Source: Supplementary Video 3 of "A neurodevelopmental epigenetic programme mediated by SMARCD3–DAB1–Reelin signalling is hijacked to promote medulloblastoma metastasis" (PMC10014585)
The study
The authors examine what SMARCD3, a subunit of the SWI/SNF chromatin remodelling complex, does in medulloblastoma, a childhood tumour of the cerebellum, and in cerebellar development, using human tumour cell lines, mice and patient data.

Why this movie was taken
It allows tumour cells to be watched directly in brain tissue, alongside scratch-wound films in culture. GFP-labelled MED8A cells (a human group 3 medulloblastoma line; green) were implanted into the cerebellum of SCID mice. One week later the live brains were cut into 300 µm slices and filmed by confocal microscopy. Left panel: SMARCD3 wild type (WT). Right panel: SMARCD3 knockout (KO, made with CRISPR–Cas9). In the first frame a yellow line marks the border between the labelled tumour region and normal cerebellum, which is dark because only the tumour cells carry GFP. Each frame is a maximum intensity projection of a z-stack, taken every 6 min; the printed clock runs from 0 to 414 min. No scale bar is shown.

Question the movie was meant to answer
How do tumour cells with and without SMARCD3 behave over time at the border between tumour and normal cerebellum?

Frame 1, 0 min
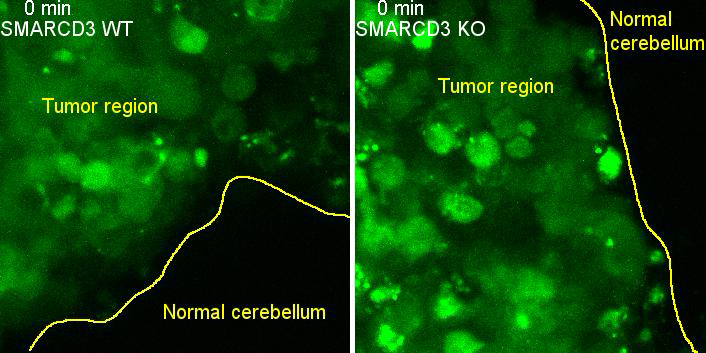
Human group 3 medulloblastoma cells have formed a graft in the mouse cerebellum, and the slice keeps them among living neurons, glia and matrix, none of which carry GFP. To invade, a tumour cell must push out actin-driven protrusions, grip neighbouring cells or matrix, and use actomyosin contraction to pull its body and nucleus through narrow gaps. SMARCD3 would act upstream of this machinery: as a subunit of SWI/SNF, which uses ATP to reposition nucleosomes, it helps set which genes are accessible. A week after implantation, any knockout effect should therefore reflect an established gene-expression state, and the test is whether that state alters how cells move at the tumour edge.

At the start, both grafts are crowded and confined to their side of the border, with no GFP-labelled cell visible in normal cerebellum. Most distinct cells in both genotypes are rounded; in the WT graft, a thin curved strand beside a dark gap may be a process. One bright, compact KO cell already sits against the border, so position alone does not separate the genotypes. Small GFP-positive specks in both are probably blebs or fragments of damaged cells. Motility cannot be judged from one time point.

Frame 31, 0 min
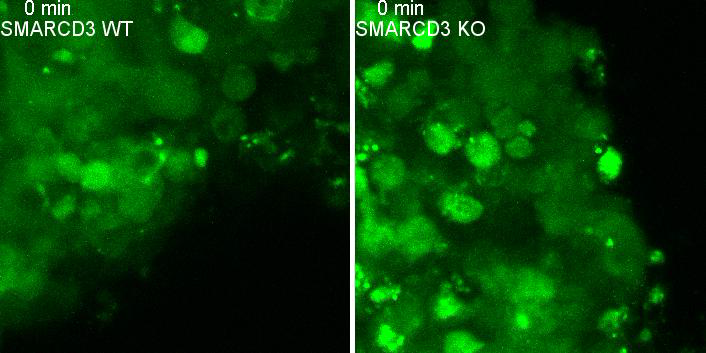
The tumour cells have not moved: the clock still reads 0 min, and every distinct cell and GFP-positive speck in both grafts keeps its place and shape. Only the drawn border is gone, so this is still the starting state.

Without the line, the graft margins themselves can be compared. WT signal fades gradually into the unlabelled cerebellum, probably because labelled cells there are sparser or deeper in the slice, while the KO margin is more sharply outlined, with a few compact bodies along it. That difference could come from how each graft settled or how the slice was cut, so it says nothing yet about SMARCD3. Invasion would have to appear later as cells extending processes or moving their bodies into the dark tissue.

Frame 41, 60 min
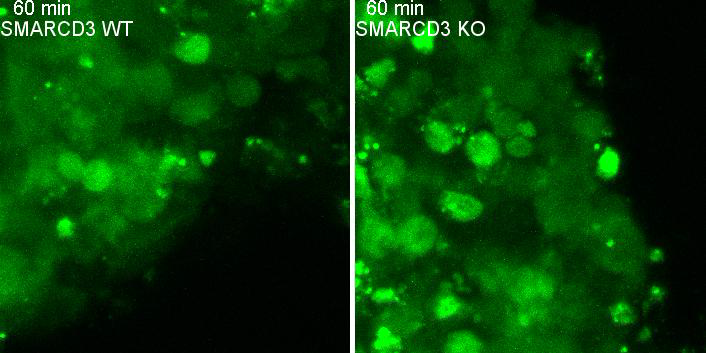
WT tumour cells are remodelling their shape and contacts inside the graft, and the dim outer edge of the graft has begun to creep toward normal cerebellum, while KO cells hold still. The WT edge moves by about a quarter of a cell width and still stops short of the original border; graft cells nearer the top drift the same way, so this looks like the mass shifting or spreading rather than single cells invading.

The WT strand beside the dark gap thickens over the first 18 min or so, then breaks up from about 42 min into an upper cluster and a lower spot as the gap fills. This supports the earlier reading of a dynamic process, probably actin-driven, that retracts or fragments, though movement in depth could also change its outline. Nearby, a dim, irregular WT cell becomes compact and bright by 36 min and then moves toward the margin, which could reflect contraction and amoeboid motion, rounding before division, or early death.

A bright pair deeper in the graft barely moves, so the drift is not uniform. KO cells keep their positions; one granular cell at the margin becomes more compact.

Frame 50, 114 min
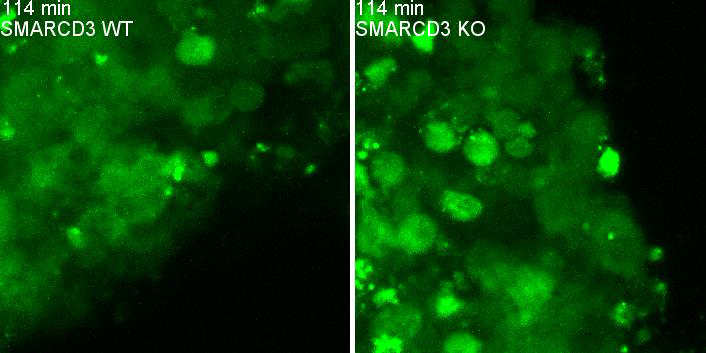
The WT graft edge keeps spreading toward normal cerebellum, now nearly half a cell width beyond its starting place, while KO cells stay almost in place. The WT edge is dim and smooth, so it shows the outer cell mass moving rather than any one cell crossing the border.

Two bright, rounded WT cells disappear one after the other. The larger dims by 84 min and is mostly gone by 90 min; its smaller neighbour dims slightly at 84 min, is round and bright again at 90 min, and is lost by 96 min, with a small dark patch left behind. Bleaching is unlikely, because other cells stay bright. They may have moved out of the imaged depth, or their membranes may have ruptured and released GFP; a brief recovery in one cell and no visible fragments slightly favour a shift in depth.

The compact WT cell below them elongates and becomes partly hollow at 96–102 min, then smaller and dimmer as it edges toward the margin. No daughters appear, which weakens the division idea; it may be contracting, vacuolating or dying. A small WT body higher in the graft becomes angular and shifts locally. KO cells change mainly in internal texture.

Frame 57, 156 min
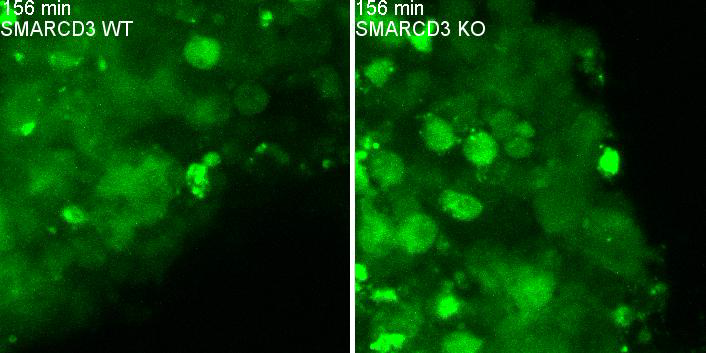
WT tumour cells are now moving their whole bodies, and the graft's dim edge reaches the original border along its leading stretches, while KO cells remain fixed. The WT edge has advanced over half a cell width; the large rounded cell well behind it has moved almost as far since the start, so displacement of the whole mass explains much of this.

At the WT margin, a loose GFP-positive cluster dims, then gathers by 126–132 min into a bright, compact body beside a smaller neighbour, more than half a cell width closer to normal cerebellum. By 144 min it stops advancing and becomes lobed and pitted. Actomyosin contraction with blebbing would fit, as would apoptotic fragmentation, so this is not yet productive invasion.

Deeper in the WT graft, a small body travels from about 126 min, then doubles back after 144 min. The compact cell creeps toward the margin until 144 min, then reverses, covering about a cell width back into the graft within 12 min and becoming broader. These reversals argue for local motility on top of bulk drift, though host phagocytes carrying tumour GFP are possible.

KO cells keep their places, including the bright one at the border; a small marginal body is lost between 126 and 138 min, through depth change or breakdown.

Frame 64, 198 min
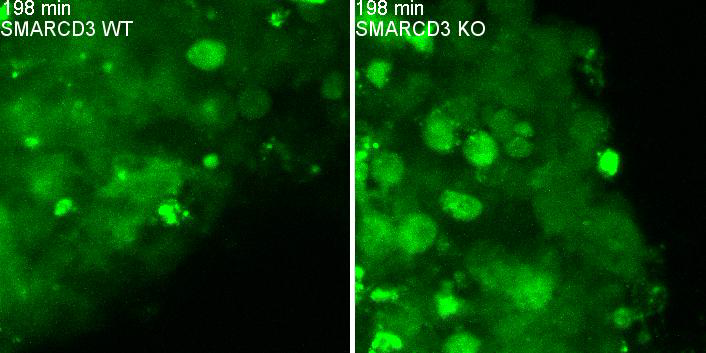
The dim front of the WT graft is now crossing the original border, while bright WT material at the margin is transported along it. The front has advanced about four-fifths of a cell width since the start and spills just past the border, but two rounded cells well inside the graft have moved about two-thirds of a cell width the same way. The tumour mass is therefore shifting or spreading as a whole, by collective movement or by slice deformation.

The lobed body holds until 162 min, then comes apart. By 168 min one bright piece has left, and by 180–186 min two bright pieces lead with smaller fragments strung out behind. They regather by 192–198 min, about one and a half cell widths from the start. The small round neighbour stays behind, so tissue drift cannot explain this.

Passive apoptotic fragmentation alone would not readily produce such travel and regathering. An unlabelled host phagocyte carrying GFP-filled fragments fits well, since SCID mice lack functional T and B cells (PMC1334210) but keep microglia and macrophages. A blebbing, amoeboid tumour cell remains possible.

The compact deeper WT body finishes its retreat by about 168 min, then makes short shifts. KO cells, including the bright one at the border, stay put; only marginal specks rearrange, and the KO edge does not advance.

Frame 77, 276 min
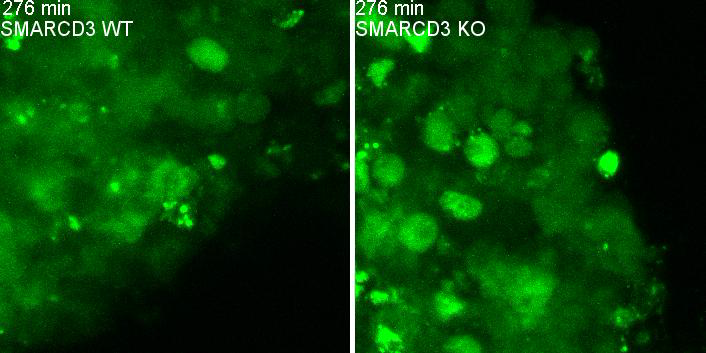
The WT tumour front pushes further past the original border and then slows. By 276 min it has gained about one cell width since the start, and broad, dim, cell-sized bodies bulge across the border. The large rounded cell behind has moved about two-thirds of a cell width the same way, so the bulge is at least partly the mass being displaced; the dim cells may lie deeper than the bright ones. No single cell detaches from the graft.

Deep in the WT graft, a compact body appears to draw out into a curved strand with a bright tip by 222 min. The bright end then moves back along the strand, away from the margin, and the shape is rounded by 264 min. This looks like a process that extends and is pulled in, though the body could instead have passed over a dimmer neighbour. A nearby body narrows to a spindle.

The bright marginal cluster scatters and regathers repeatedly: compact by 252–264 min, several pieces again at 276 min, with only a small net shift. Such cycling fits fragments inside a host phagocyte, though a blebbing tumour cell remains possible.

KO cells, including the bright one at the border, hold position; marginal material merely becomes more granular and no KO signal crosses the border.

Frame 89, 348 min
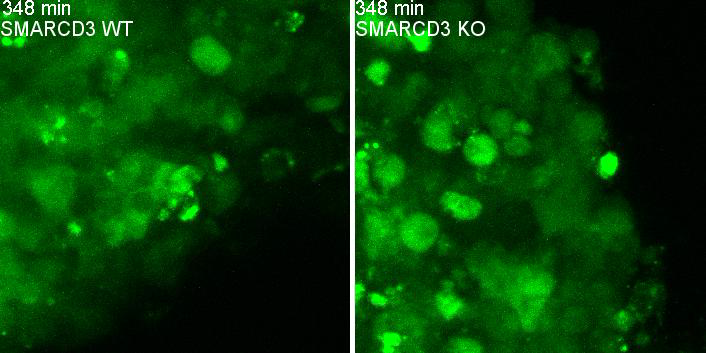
The WT front has nearly stopped advancing and now holds its place just beyond the original border. A dim, rounded, cell-sized body beside the small round neighbour at the margin becomes more distinct and straddles the border by 312–348 min. It stays in contact with the graft, so this is a tumour edge that has moved outward, not a cell migrating alone through normal cerebellum.

Behind this front, WT bodies go through more cycles of gathering and scattering without travelling far. Deep in the graft, loose GFP-positive pieces draw together by 288 min into a compact body, which becomes angular and pointed at 300–312 min. It then trails small pieces from 324 min and lies in several separate pieces by 348 min. This repeats the marginal cluster's behaviour at a second site, strengthening the idea of fragments shuffled inside an unlabelled host phagocyte. A blebbing or dying tumour cell could look similar.

The marginal cluster also regroups, while some bright pieces spread back over the paler cell mass beside it. The spindle-shaped WT body rounds up again by about 312 min. Near the border, GFP-positive specks come to outline a dark, rounded centre, perhaps an unlabelled or vacuolated cell.

KO cells hold position, including the one at the border, and the KO edge recedes slightly as its outer cells dim.

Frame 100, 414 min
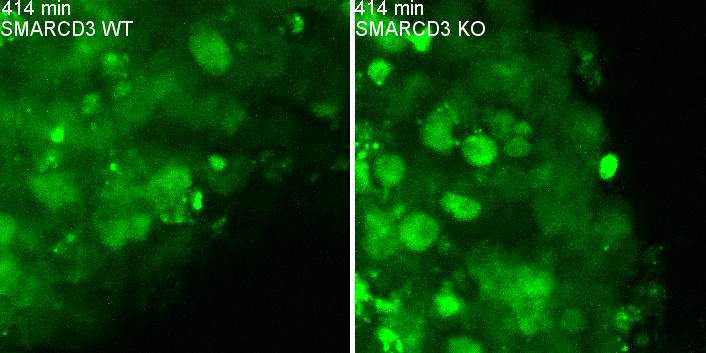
The WT tumour front ends about one cell width beyond its starting place, with dim cell mass lying past the original border but still joined to the graft. By about 372 min a small rounded outline of GFP-positive specks also sits at and just beyond the border, and it changes shape to the end; it is smaller than the large rounded WT cell and could be a tumour-cell fragment, a dying cell or a phagocyte.

Inside the margin, the bright cluster resolves by 360 min into an oval, cell-sized body with GFP throughout, bright pieces beside it. It flattens by 372 min, shifts slightly toward the border and dims to a thin rim by 390 min, then loses its outline. Such a GFP-filled body suggests that a tumour cell, not only fragments in a phagocyte, is involved; it may be changing shape and depth, leaking GFP or being engulfed.

Deeper, one WT piece stays compact while its companions fade, and a body above it splits into dim parts. The dark-centred outline near the border breaks into specks.

KO cells, including the border cell, end where they began, and no KO signal crosses the border. WT therefore advances and KO does not, but a moving mass is not proof of single-cell invasion, and one field per genotype, possibly with host-cell motion and tissue spreading, cannot prove SMARCD3 drives the difference.

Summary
Invasion requires a tumour cell to extend actin-driven protrusions, grip its surroundings and pull its body through narrow gaps. SMARCD3, through SWI/SNF, could set expression of genes for this machinery, but the movie shows behaviour, not chromatin or actin. At 0 min both grafts are crowded with mostly rounded cells and lie behind the drawn border. The main WT change is slow: its dim outer edge creeps toward normal cerebellum, reaches the border along its leading stretches by about 150 min, spills past it by 198 min, and slows after about 270 min at roughly one cell width from its start. The large rounded WT cell well behind the edge moves up to three-quarters of a cell width the same way, so much of this is the whole mass shifting. Over this, smaller events are faster: a strand breaks up by 60 min, two bright cells disappear between 78 and 96 min, a compact body creeps toward the margin and reverses after 144 min, and bright marginal pieces travel along the border and regroup from 168 to 198 min. Gathering and scattering continue to 414 min. Distinct KO cells keep their places throughout, including the one at the border, changing mainly in outline and texture.

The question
The movie answers partly. The WT graft edge advances and dim, cell-sized WT bodies come to lie across and just beyond the original border, while no KO signal crosses it and the KO edge recedes slightly as its outer cells dim. Comparing 0, 156, 276 and 414 min shows this best, with contrast raised because the WT front is faint. Overall WT brightness inside the graft stays steady, so the advance is not general brightening. This is consistent with SMARCD3 supporting motility, as is the companion scratch-wound film, where the WT gap narrows by about a quarter over 492 min and the KO gap by about 6%. Invasion by single cells is not shown: no cell detaches and moves through normal cerebellum. Collective migration, growth pressure, slice spreading or cells shifting in depth could all move the WT front, and some bright moving bodies may be host cells. Replicate slices, a label on the host tissue, tracking in three dimensions and SMARCD3 re-expression would be needed.

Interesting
1. The WT front moves about one cell width, and cells behind it move half to three-quarters of that. Either the mass migrates together or the slice deforms. The displacement is clear; confidence in active migration is low to moderate. Labelling host nuclei would show whether normal tissue moves too, and myosin inhibition would test for active force.

2. WT fragments at the margin travel and regroup (168–198 min), and a deeper group gathers and scatters similarly (276–348 min). Host microglia or macrophages may be carrying engulfed tumour material; in zebrafish spinal cord, microglia take up debris of killed neurons within 20–30 min (PMC4553390). Blebbing tumour cells could look alike. The movement is clear; I am moderately confident in a phagocyte. Filming with labelled microglia and a tumour nuclear marker, then depleting microglia, would test this.

3. Two neighbouring WT cells vanish in turn: the larger dims from 84 min, while the smaller brightens again at 90 min before it is lost by 96 min. They may have shifted in depth or lost GFP through membrane rupture. Confidence in either cause is low. The original z-stacks and a membrane-impermeant death dye would separate them.

4. KO cells stay in place although several change outline or texture. They may keep cortical activity but fail to turn it into traction, or be tightly packed or unhealthy. Confidence is low. Actin and myosin reporters, adhesion staining, viability dyes and mixed WT–KO grafts would help.

